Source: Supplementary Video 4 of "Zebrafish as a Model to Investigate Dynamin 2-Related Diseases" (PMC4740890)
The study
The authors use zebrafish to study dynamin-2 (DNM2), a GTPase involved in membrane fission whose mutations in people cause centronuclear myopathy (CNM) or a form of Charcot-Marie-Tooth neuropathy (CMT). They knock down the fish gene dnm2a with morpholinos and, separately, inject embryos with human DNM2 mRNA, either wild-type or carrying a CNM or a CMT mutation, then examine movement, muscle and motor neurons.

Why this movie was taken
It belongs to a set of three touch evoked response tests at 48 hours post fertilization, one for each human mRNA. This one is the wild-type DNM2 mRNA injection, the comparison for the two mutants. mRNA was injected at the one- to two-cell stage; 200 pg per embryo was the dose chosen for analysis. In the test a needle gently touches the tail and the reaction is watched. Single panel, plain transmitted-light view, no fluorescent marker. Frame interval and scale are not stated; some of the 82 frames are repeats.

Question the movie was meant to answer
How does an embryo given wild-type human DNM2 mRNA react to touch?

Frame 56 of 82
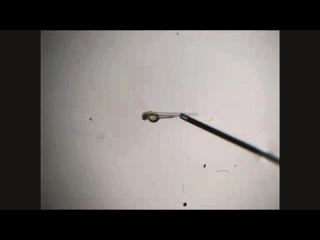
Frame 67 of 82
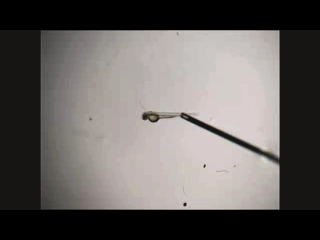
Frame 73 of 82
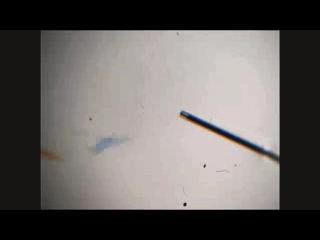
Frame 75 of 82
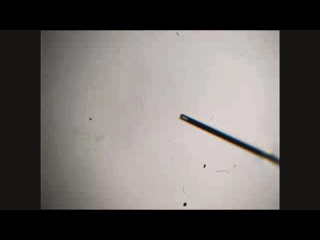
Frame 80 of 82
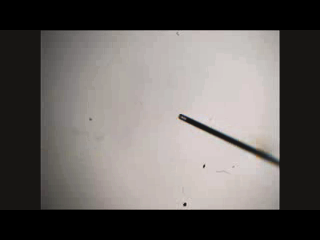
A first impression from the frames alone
The escape seems to begin as a pivot around the yolk, before any travel. Seen: frame 70 blends two moments. The head and yolk extension are only partly present on their resting line, while the dark yolk outline stays nearly in place. New faint shade surrounds the ventral side of the yolk and the dorsal trunk. Inference: the body turned or folded about its heavy yolk region before it translated, as in stage 1 of a C-bend. This embryo lies on its side, so a left-right bend would be largely out of the image plane. Shade on both the dorsal and ventral sides could therefore mean a roll upright combined with the bend. The notes infer a first bend but do not describe a fixed pivot or a roll.

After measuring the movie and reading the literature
Touched fish embryo folds up before swimming off
In one blended video picture of one touched embryo, the body looks more compact around its yolk, still at its resting place, just before it shoots away, as expected at the start of a normal fish escape.

First, what is missing. The roll could not be tested (one view, no body outline), the timing is unknown, and the test for a fixed yolk came out undecided. The finding rests on one embryo, one escape and one blended picture.

A 48 hpf embryo given wild-type human DNM2 mRNA lies on its side, is touched on the tail, and leaves to the left. The first reader proposed that frame 70 catches it turning about its yolk before it travels.

The colour fringes are usable. Red carries mainly the earlier moment, blue mainly the later, green about half of each (green fraction 0.41-0.50 in 10 pictures; red-first continuity better in 18 of 21 transitions). Frames 70-72 repeat one picture.

In blue, the head has lost about half its darkness (109 to 53), as has the trunk (60 to 31), while a dark zone appears below the yolk (6 to 50) and a faint one above the trunk (2 to 13). The yolk region stays dark (113 to 100). The darkness is moved, not lost: 96% remains at the resting place, its centroid shifts about 1 px, and it is shorter along the old body axis and wider across it. In the next distinct picture the fish is about 55 px away, and then 59 px further. So, in this event, the body changed pose before it travelled.

The stronger claim fails to reach proof. A crude codec simulation disfavours an embryo already gone (blue yolk darkness 2-7 expected, 98 observed), but does not separate a fixed yolk from a dark folded body centred there. The luma fit says the same (13.6 versus 14.0), and the yolk's top and left rims do lighten in blue (95 to 70, 118 to 85). The shade ends on codec block edges. A rigid swing fits no better than no rotation.

Of five other movies, only video 6 (CMT mRNA) shows a similar blended onset, weakly: 93% of darkness kept, 2.5 px shift, the gain mostly one codec block. Videos 5 and 1 do not show it; videos 2-3 could not be judged from the frames viewed. No effect of the mRNA can be claimed, and there is no uninjected 48 hpf control.

The explanation is ordinary. The escape opens with a C-start that draws head and tail together, then a power stroke (PMC12180146). That the compact pose is this bend is inference. The source paper plots only swimming versus non-swimming embryos (Supplementary Fig. 7) and, in the passages read, does not describe the first bend. The observation stands; the mechanism is known; pivot and roll remain untested.

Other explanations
1. Compression spill with no real second pose: against, gains are matched by losses at head and trunk and rise R<G<B, blank area unchanged. For: the outline follows codec blocks. About 5%.
2. Fish already gone, old image left by the codec: against, simulated blue yolk 2-7 versus 98 observed; the simulation is crude. About 3%.
3. Rigid in-plane swing about the yolk: best fits 0 and -10 degrees (rms 24.6 and 25.1), so no large swing explains it; a swing plus bend stays open. About 10%.
4. Roll upright with the bend: expected for a side-lying embryo; nothing here tests it. Compatible with the best explanation rather than exclusive.
5. Needle push: the needle moves about 1.6 px between the two poses (139.65 to 138.07). It could nudge the tail but hardly withdraw the head. About 5%.

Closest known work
Nearest, opened: PMC12180146, escape of zebrafish larvae at high speed: stage 1 C-start draws head and tail together, stage 2 power stroke; centre of mass tracked near the swim bladder. Same: bend before power stroke. Differs: larvae with a swim bladder, dystrophin mutants, resolved timing. Left as new: nothing established; only the untested possibility of a roll in a side-lying 2-day embryo.
Opened: PMC3572173, dnm2 morphants, touch response or none at 3 dpf, no kinematics in the passages read. Opened: PMC13642170, head tracking of 2-day touch responses, no pivot or roll in the passages read.
Not opened, abstract openings only: PMC7481021, PMC3281131, PMC3882057.

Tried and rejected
Red, green and blue as three sequential exposures: rejected, green holds both poses (two ghosts in frame 73). The sharp yolk ring as proof of a fixed yolk: rejected, a uniform cover fits nearly as well (14.0 versus 13.6) and a simulated heavily compressed blob gives similar slopes. Rigid rotation: no useful angle. Linear unmixing of pose 2: compact mass, no readable outline.

